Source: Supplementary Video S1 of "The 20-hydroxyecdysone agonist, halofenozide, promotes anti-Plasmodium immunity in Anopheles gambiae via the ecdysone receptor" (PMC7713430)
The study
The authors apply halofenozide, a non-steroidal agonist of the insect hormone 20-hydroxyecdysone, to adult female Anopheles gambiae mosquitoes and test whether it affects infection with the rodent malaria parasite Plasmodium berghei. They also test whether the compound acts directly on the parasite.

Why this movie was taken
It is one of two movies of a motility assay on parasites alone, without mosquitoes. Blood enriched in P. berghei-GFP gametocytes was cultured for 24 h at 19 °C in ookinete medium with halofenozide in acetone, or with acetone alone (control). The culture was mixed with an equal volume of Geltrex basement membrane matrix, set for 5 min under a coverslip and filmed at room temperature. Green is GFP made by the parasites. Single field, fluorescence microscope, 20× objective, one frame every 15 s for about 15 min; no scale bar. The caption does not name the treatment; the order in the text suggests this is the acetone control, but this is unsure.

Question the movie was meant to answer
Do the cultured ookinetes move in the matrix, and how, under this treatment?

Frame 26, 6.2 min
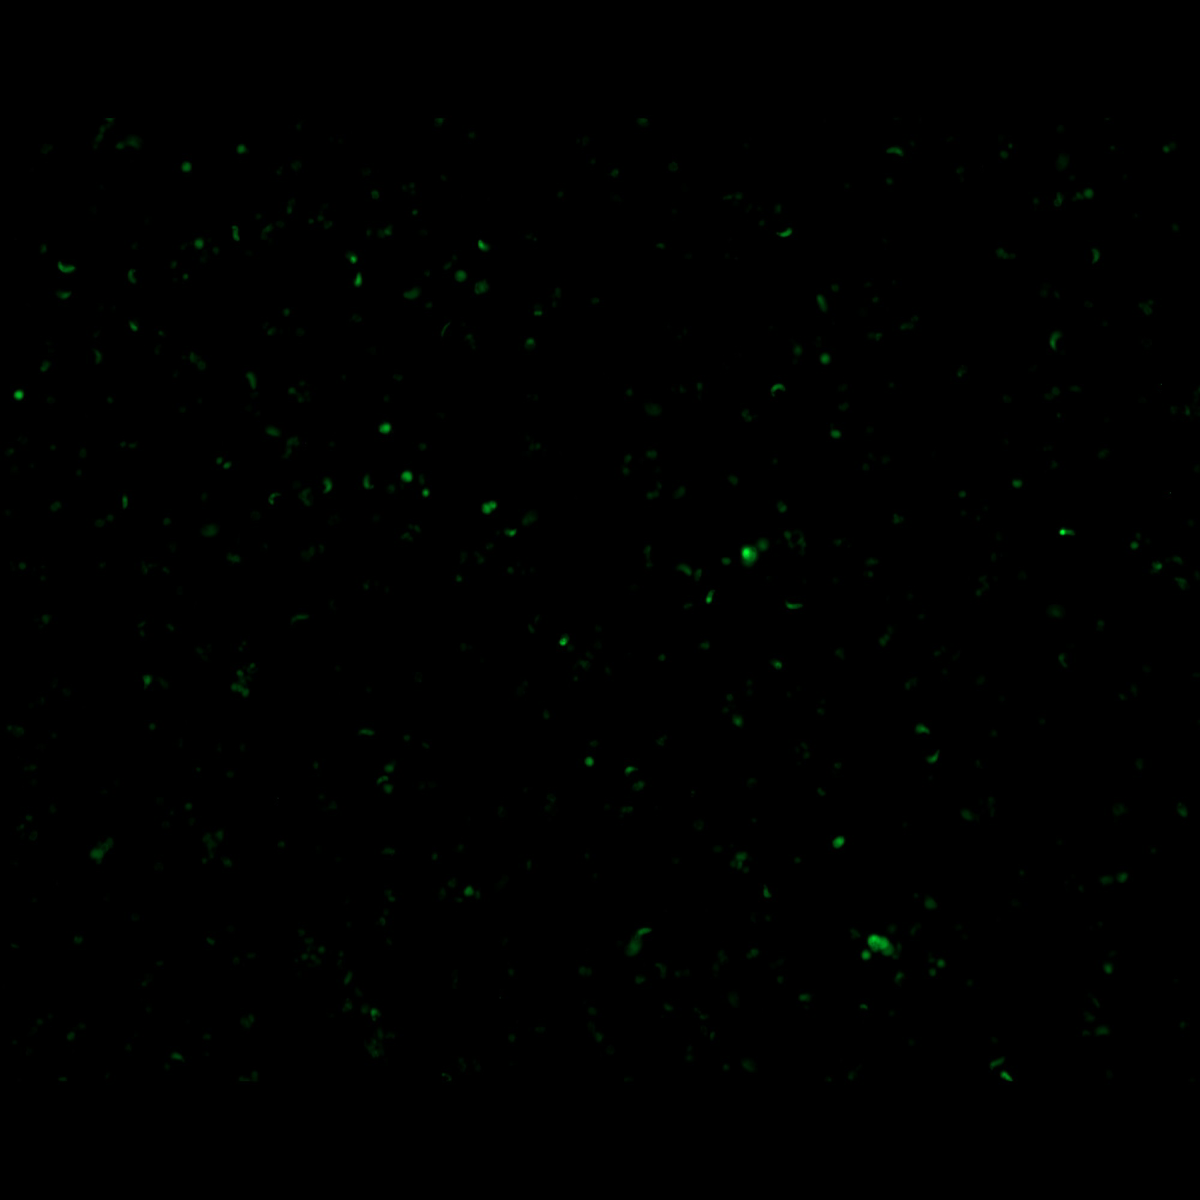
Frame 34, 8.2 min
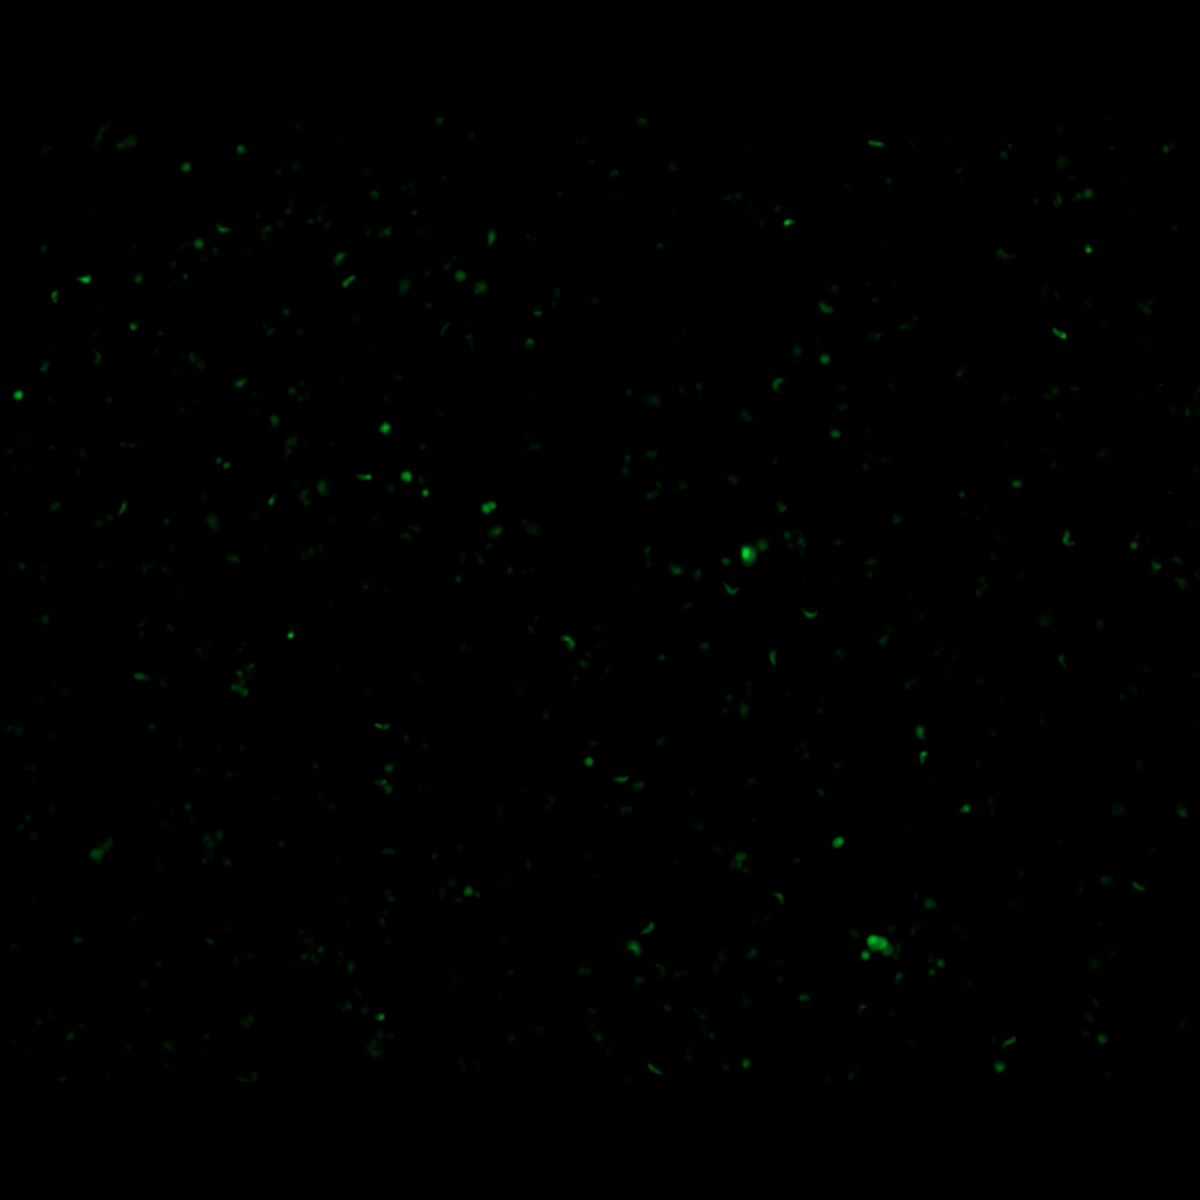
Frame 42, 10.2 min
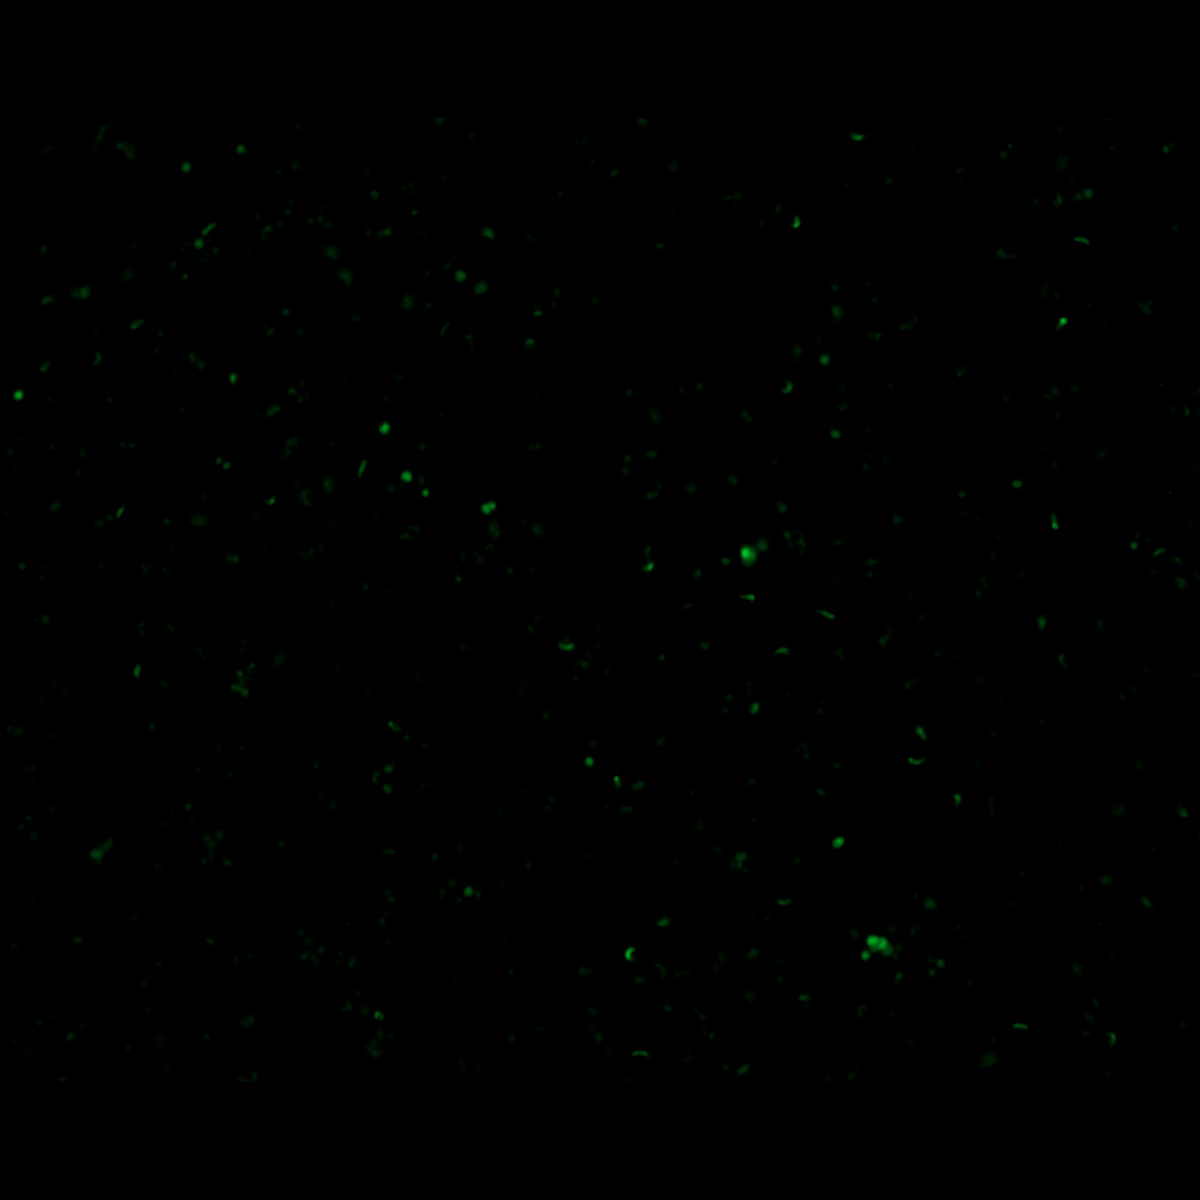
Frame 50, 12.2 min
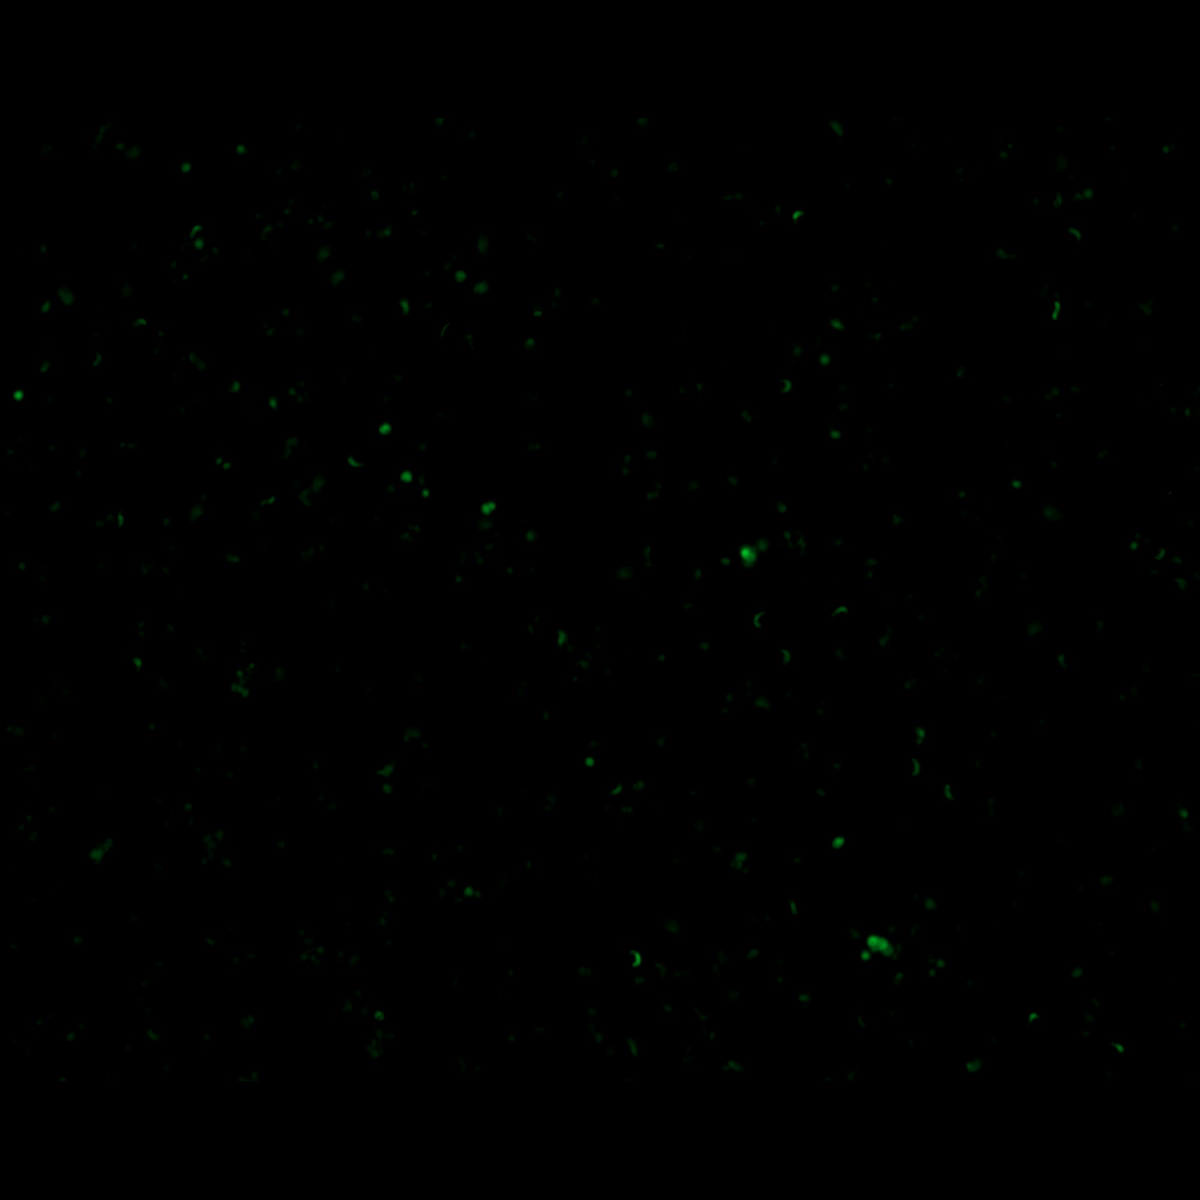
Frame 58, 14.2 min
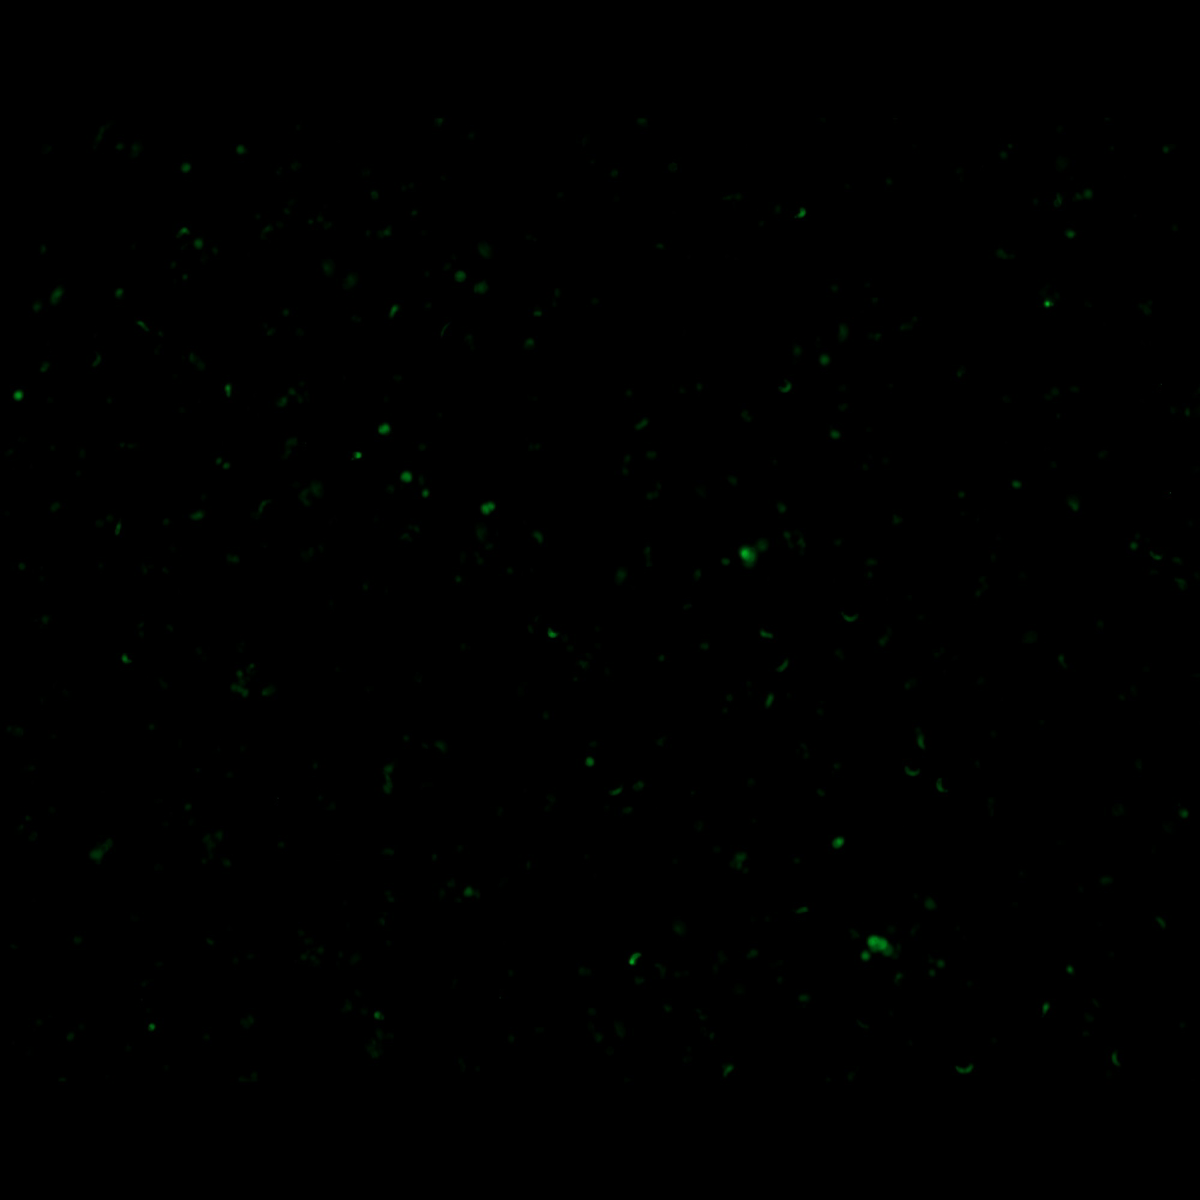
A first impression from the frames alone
Ookinetes that turn nearly in place mostly turn the same way (clockwise in projection). Frames: the crescent at the lower edge of the close-up opens downward (7.5-8.0 min), left (8.8-9.5), up (10.0-10.8), right (11.2-12.0), then down again (13.0-13.2), a full clockwise turn. The cell below the bright central cell opens right, then down, then left (8.0-12.2). The one above it goes right, down, left, up and right again (8.0-11.2). The one beside the round cells goes from cupped to open-right in repeated cycles. Note 8's cell also turned clockwise. One cell near the top right of the close-up may turn the other way. Established: ookinetes follow a conserved left-handed helix in gel (PMC4286792). Inference: a left-handed helix turns clockwise when it advances toward the viewer and anticlockwise when it recedes, so a bias to one sense would mean these cells head toward the same side of the gel, or that a nearby surface selects the sense. The notes describe turning but never compare its direction between cells.

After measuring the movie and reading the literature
Circling parasites turn both ways, mostly equally
Malaria ookinetes circling almost on the spot in a gel turn steadily, but over the whole movie about as many turn anticlockwise as clockwise (10 and 8 cells), and the apparent clockwise preference is a late, non-significant excess among the sharply focused cells.

Ookinetes in gel glide along helices. Side-on, a helix is a wavy line; end-on, it is a crescent turning almost on the spot. The first reader saw several crescents turn clockwise and proposed that most do.

The decisive tests of why, depth and image mirroring, cannot be run on these files. The count can, and it goes against the claim. The cells I could match to the description do turn clockwise. But of 23 strongly turning cells in the main movie, 8 turned only clockwise, 10 only anticlockwise and 5 both. A looser filter gave 18, 14 and 7 both, and near-stationary cells split 7 to 7. None of twelve whole-movie settings gave a significant bias. The method was right in all 400 synthetic tracks, and rotation of the cell's long axis agreed in all 35 scorable cells. Anticlockwise cells are plain to the eye, one beside a clockwise cell and a pair nearby. The companion movie gave 14 clockwise and 20 anticlockwise. One companion track I viewed looked more like side-on travel than turning in place, so its single tracks are less secure.

The impression had a basis. In roughly the reader's interval clockwise cells led 12 to 4 (p=0.077). I re-tracked with a lower threshold to see whether missed cells caused this. They did not fully: clockwise still led 14 to 6 (p=0.12). The lead lay in sharp cells, 9 to 1, while blurred cells split 5 to 5. Early frames leaned the other way, 5 to 11, and the companion movie's late frames did too, 10 to 13. A chance late excess seen through selection by focus is my best reading; a real but local excess is not excluded.

In this movie clockwise cells tended to sharpen and anticlockwise cells to blur (17/5 against 5/12). A left-handed helix turns clockwise when approaching the observer, so this would fit a focal plane on the viewer's side. That is inference: the link was found after looking, varies with settings and is absent in the companion movie.

A surface rule is not supported for these cells, since sharp in-place cells go both ways, 5 to 4. One clockwise cell did circle in steady focus for about three turns, so contact or tethering is possible for it.

The source paper says only that both groups glide normally and shows no motility in the figures opened or the supplement. Left-handed helices and stationary rotation are already described. What is left is a count that finds no overall preference.

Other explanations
1. A real late clockwise excess in this field (cells heading to one side, or arriving at one surface): about 15%. For: 12 vs 4 and 14 vs 6, sharp 9 vs 1. Against: p 0.07-0.15, interval chosen after seeing the data, early frames reversed, S2 late frames 10 vs 13 and 12 vs 18.
2. A nearby surface or tether selects the sense as a general rule: about 5%. For: (776,394) makes about 3 clockwise turns from frame 31 to 60 at steady edge index 0.29-0.31, unlike a cell advancing with the published 12.6 µm pitch; Toxoplasma tethered upright twirls clockwise. Against: sharp in-place cells are 5 vs 4 (main) and 11 vs 7 (S2). Tethering was not tested.
3. Aliasing, drift or tracking error making false anticlockwise cells: under 3%. Against: 35 of 35 agreement with axis rotation and direct viewing. One S2 track, listed at (607,170), looked like side-on travel and left the cropped field when viewed in uncorrected frames, so single S2 tracks should not be trusted without viewing.
4. No fixed sense within a cell: about 5%. 5 of 23 main-movie cells showed both senses and 0 of 34 in S2; looser filters 7 of 39 and 2 of 70. A reorienting helix axis would do the same.

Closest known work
PMC4286792 (passages read), nearest: 3D tracking of P. berghei ookinetes in Matrigel; almost exclusively left-handed helices (80%), period 1.6 min, pitch 12.6 µm; clockwise while approaching the observer is left-handed; 2D data alone cannot give the chirality. It cites Vlachou 2004 for stationary rotation (not opened). Same: parasite, stage, gel. Differs: it has z; passages read give no count of projected senses.
PMC8033522 (passages read): ookinetes circle on soft gels, move linearly on stiff ones; no sense scored in passages read.
PMC3906025 (passages read): Toxoplasma in Matrigel, all left-handed; clockwise twirling on glass suggested to be a tethered left-handed corkscrew. Different parasite.
Left as new: only a count of projected senses showing no overall bias.

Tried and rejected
Sharpness level by sense: no difference (p=0.97, 0.41). Peak-brightness change by sense: rho +0.53 in the main movie, -0.35 in S2: not general. At 1.5 turns unsmoothed the main movie gave 8 vs 2 clockwise (p=0.11), shrinking to 3 vs 0 and 1 vs 0 with smoothing, while S2 gave 10 vs 14. Idea that the late excess comes only from undetected faint cells: re-tracking did not remove it (14 vs 6). Pixel size 0.52 µm is inferred from camera and objective; the expected image height, 963 px, matches. Not possible: z position, mirroring, blind human scoring.

